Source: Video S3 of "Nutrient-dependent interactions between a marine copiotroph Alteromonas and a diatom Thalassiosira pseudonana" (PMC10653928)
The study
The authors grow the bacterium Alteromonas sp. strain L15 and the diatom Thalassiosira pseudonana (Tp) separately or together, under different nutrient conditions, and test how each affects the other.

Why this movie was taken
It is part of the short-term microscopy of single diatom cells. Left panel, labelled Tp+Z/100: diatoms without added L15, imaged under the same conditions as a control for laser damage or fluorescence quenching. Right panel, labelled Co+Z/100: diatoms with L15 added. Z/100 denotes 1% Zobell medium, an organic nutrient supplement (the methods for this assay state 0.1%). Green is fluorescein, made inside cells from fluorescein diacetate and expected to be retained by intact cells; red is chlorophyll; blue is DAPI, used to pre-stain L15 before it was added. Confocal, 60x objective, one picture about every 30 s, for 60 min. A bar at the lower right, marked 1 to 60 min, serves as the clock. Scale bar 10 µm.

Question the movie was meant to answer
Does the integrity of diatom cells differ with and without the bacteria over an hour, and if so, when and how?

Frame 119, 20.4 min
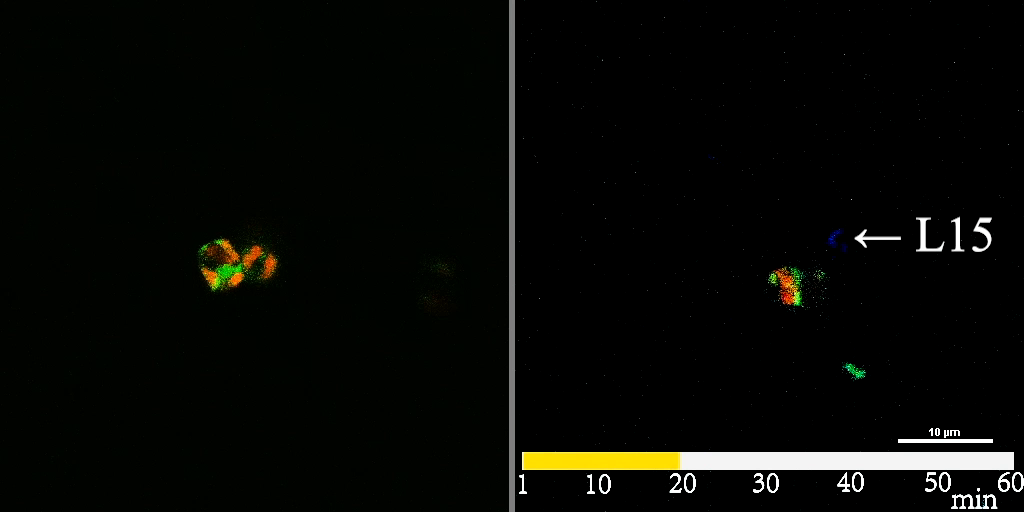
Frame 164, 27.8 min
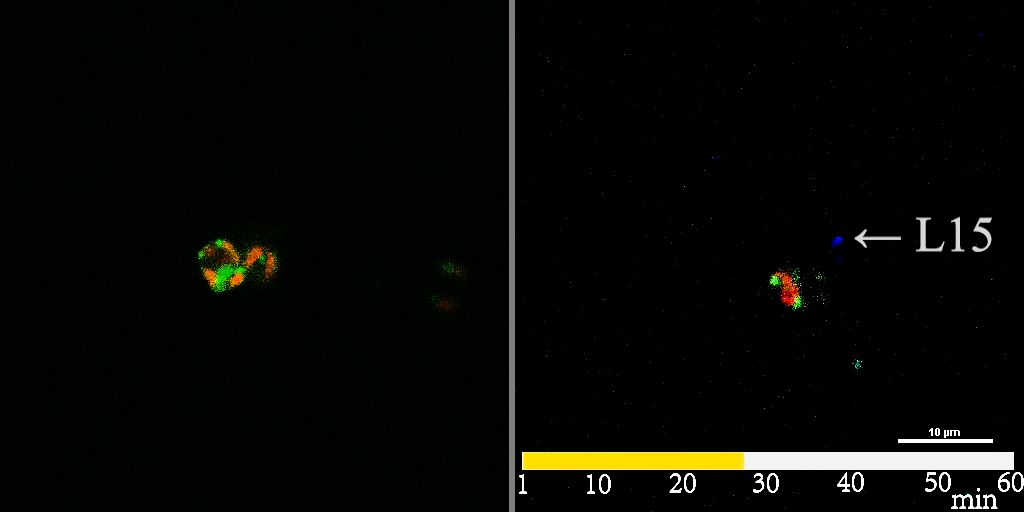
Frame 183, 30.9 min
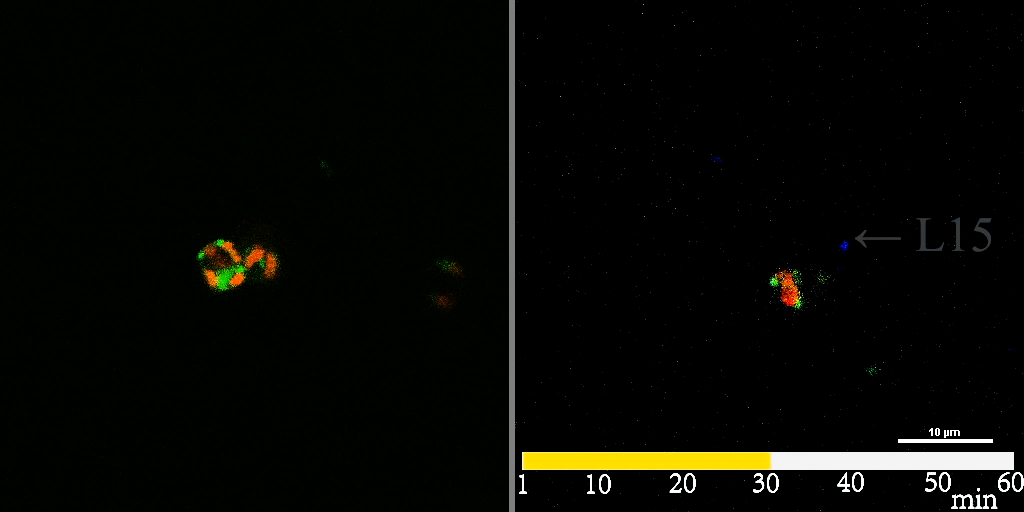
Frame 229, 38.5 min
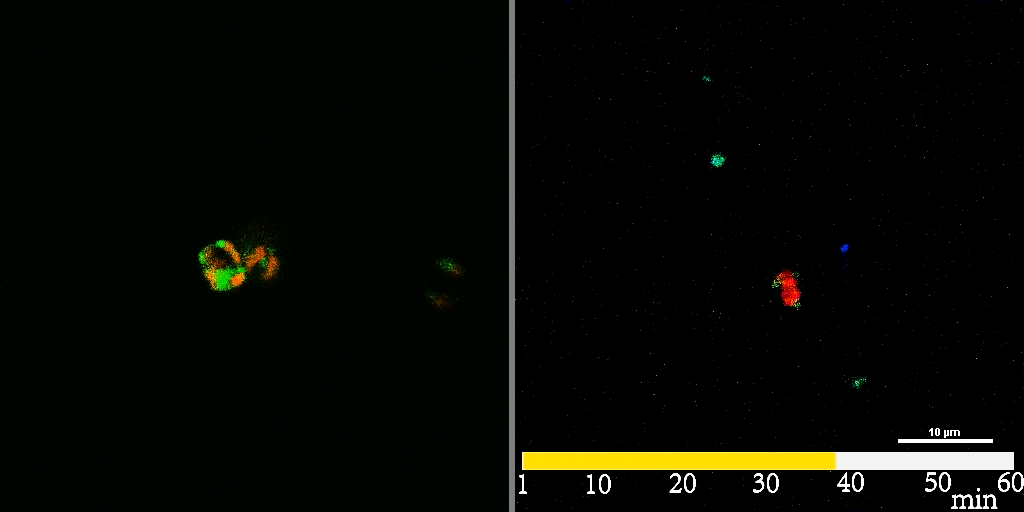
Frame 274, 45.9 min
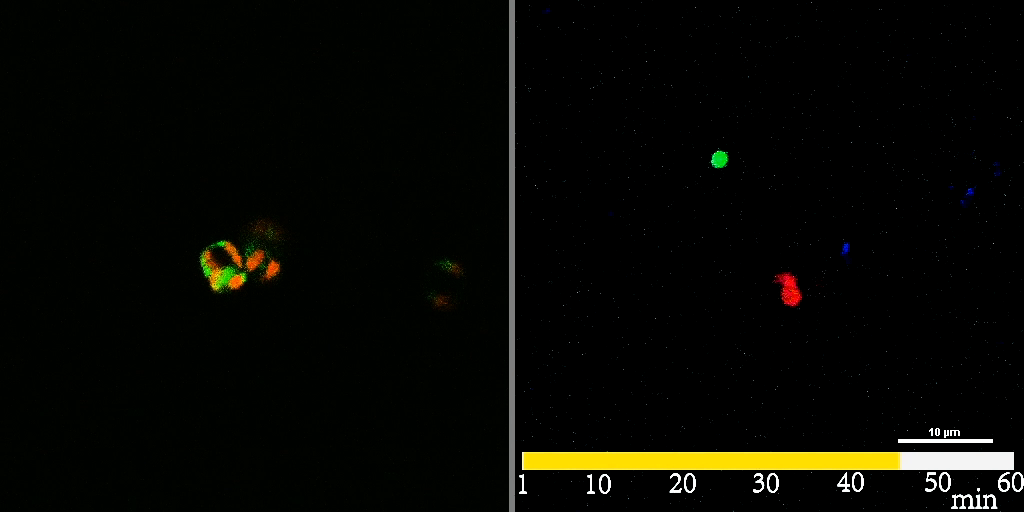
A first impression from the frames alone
A stationary DAPI body becomes a fluorescein-filled sphere and then vanishes: possible spheroplast formation and lysis. Seen: a faint DAPI speck recurs at nearly the same place from about 19 min, gains fluorescein from about 35 min, and becomes a sharply round body just over 2 µm wide by 43-46 min. It is absent in the picture near 46.4 min. Established: in Pseudomonas aeruginosa, rods can turn into round cells and lyse explosively, releasing DNA, enzymes and vesicles. Inference: if this is L15, it may be a bacterium losing its wall, taking up or making dye, and bursting. Bacterial lysis would be one route for releasing lytic factors. A vesicle, a clump or a particle rising into and leaving the section also fits. Most of this comes after the diatom began losing dye, so this body cannot have started that loss.

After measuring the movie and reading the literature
Bacterium-sized spot greens slowly, then vanishes at once
One spot marked with DNA dye slowly filled with green dye over about 13 minutes and was gone in the next picture half a minute later, but the movie cannot show whether it burst, swam off, or ever changed shape.

What decides between bursting and leaving is missing: no z-stack, no membrane or free-DNA dye, and one image per half minute. The event is one body.

It is real. At a fixed place about 16 µm from the diatom with bacteria, a DAPI speck appears at 19.9 min. Green is perhaps slightly raised from about 28 min, clear from 33 min, and bright by 46.0 min; in the next image more than 99% is gone. Nothing green remains and no halo is seen. The diatom's red signal and the labelled bacterium in the same panel stay put, so this is no cut or focus jump.

Whether it became a sphere is open. The display clips from about 41 min. A body of fixed width that only brightens is preferred in three of four fits to its profile, while one fit prefers growth; an unclipped green body at upper right also widens a little under the same fits. The true width could be about 0.9 to 1.6 µm, depending on the assumed clipping. Blue cannot be used to follow DNA once green is bright, because of video compression.

Whether it burst is also open. A blue-only smear lies about 1.5 µm away in the first image after loss, and in no other of the 120 images. In normally quiet places such a signal is rare, 0.1-0.3% of late images, although 6.6% with busy places included. That counts against a chance passer-by. It fits released DNA, but also a stained cell swimming off or dislodging the body. It is gone one image later.

I prefer a held, stained bacterium that greens and then lets go, at about 50%, because the FDA was not washed off and sterility was not guaranteed. Of three non-chlorophyll green bodies followed in this panel, two greened slowly in place and one vanished in one step. Departure was not imaged. A particle crossing the section explains slow arrival but not sudden exit. Identity as L15 is inferred from DAPI alone.

The paper does not discuss it; Fig. 4G shows the spot unlabelled and Fig. 4H lacks it. The supplement's legends list nothing on this assay beyond Video S3. The nearest opened work is explosive lysis in P. aeruginosa, with rounding in seconds and mostly sub-minute survival. What would be left as new is the host, and it is untested. The vanishing comes after the diatom had lost nearly all its green, so it did not cause that loss.

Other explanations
1. Bacterial rounding then lysis, about 22%; n = 1 loss. For: round at the end; >99% lost within 0.5 min; no halo expected at this sampling. A blue-only smear about 1.5 µm away is present in frame 278, the only 1 of 120 images with that signal at the site. Normally quiet right-panel windows show such blue in only 0.1-0.3% of images in 40-60 min; including busy spots, 6.6%. This goes against chance in quiet areas and fits either released DNA or a stained cell swimming away or knocking the body off. Against: gone 0.5 min later; no rod-to-sphere change resolved; DAPI pre-stain cannot mark released DNA.
2. Preformed particle, vesicle or diatom bleb moving through the section, about 20%. For: widening disc, sharpening edge (about 3 to 1.6 px; clipping also does this); the unclipped neighbour also widens slightly. Against: slow entry does not give exit within 0.5 min unless it also breaks loose.
3. Same body moved to (974,154), about 5%. For: that body first clearly exceeds baseline (67±64) at 1,378 in the same image the first is gone. Against: dim start, 27 µm away, and already 470 with a blue speck one image before.
4. Whole-field drift or edit, about 3%: neighbours stable.

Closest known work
Nearest opened: PMC4834629, P. aeruginosa, 150 release events: rods turn round in <5-10 s and explode; 86% of round cells last <60 s, some much longer. Same: a round body vanishes abruptly. Differs: about 13 min of build-up, no rod stage, no extracellular-DNA stain, one body. New, if it were lysis: the host, Alteromonas beside a diatom; that is untested here.
PMC13710752 (opened): A. macleodii makes Thalassiosira rotula protoplasts over hours to days; concerns diatom cells with chloroplasts.
PMC11858312 (opened): pleomorphic Pseudoalteromonas piscicida and bulbous vesicles, SEM only.
PMC13059764 (opened): A. macleodii EP with T. pseudonana; no bacterial sphere or burst in the passages returned.
PMC5074294 (opened): FDA vital stain in phytoplankton; bacteria gated out.
PMC10710452, PMC8529241 (not opened): explosive lysis in Burkholderia and Shewanella.

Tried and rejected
Corrections on re-check: the body at (449,266), which I had used as a neighbour and a fourth green body, lies left of the divider (x 509-514), so it belongs to the control panel, a separate recording; it is withdrawn. My "about 4% of late windows" rate for blue signal included control-panel windows and busy spots; replaced by a check. My statement that width is mostly a display effect is weakened by a check.
Splice or field jump: rejected. Green halo: none, not decisive at 30 s. Blue/green ratio as DNA track: dropped (chroma bleed). Blue sits 1.4 px left of green (0.2-0.6 px in the two other right-panel bodies): a DAPI speck may lie beside or at the edge of the green body; unresolved. The L15 box series in a check and left-panel list in a check were spoiled and not used. Round objects in Videos S1/S2 sit partly at the same pixels in both, so may be optical dirt.

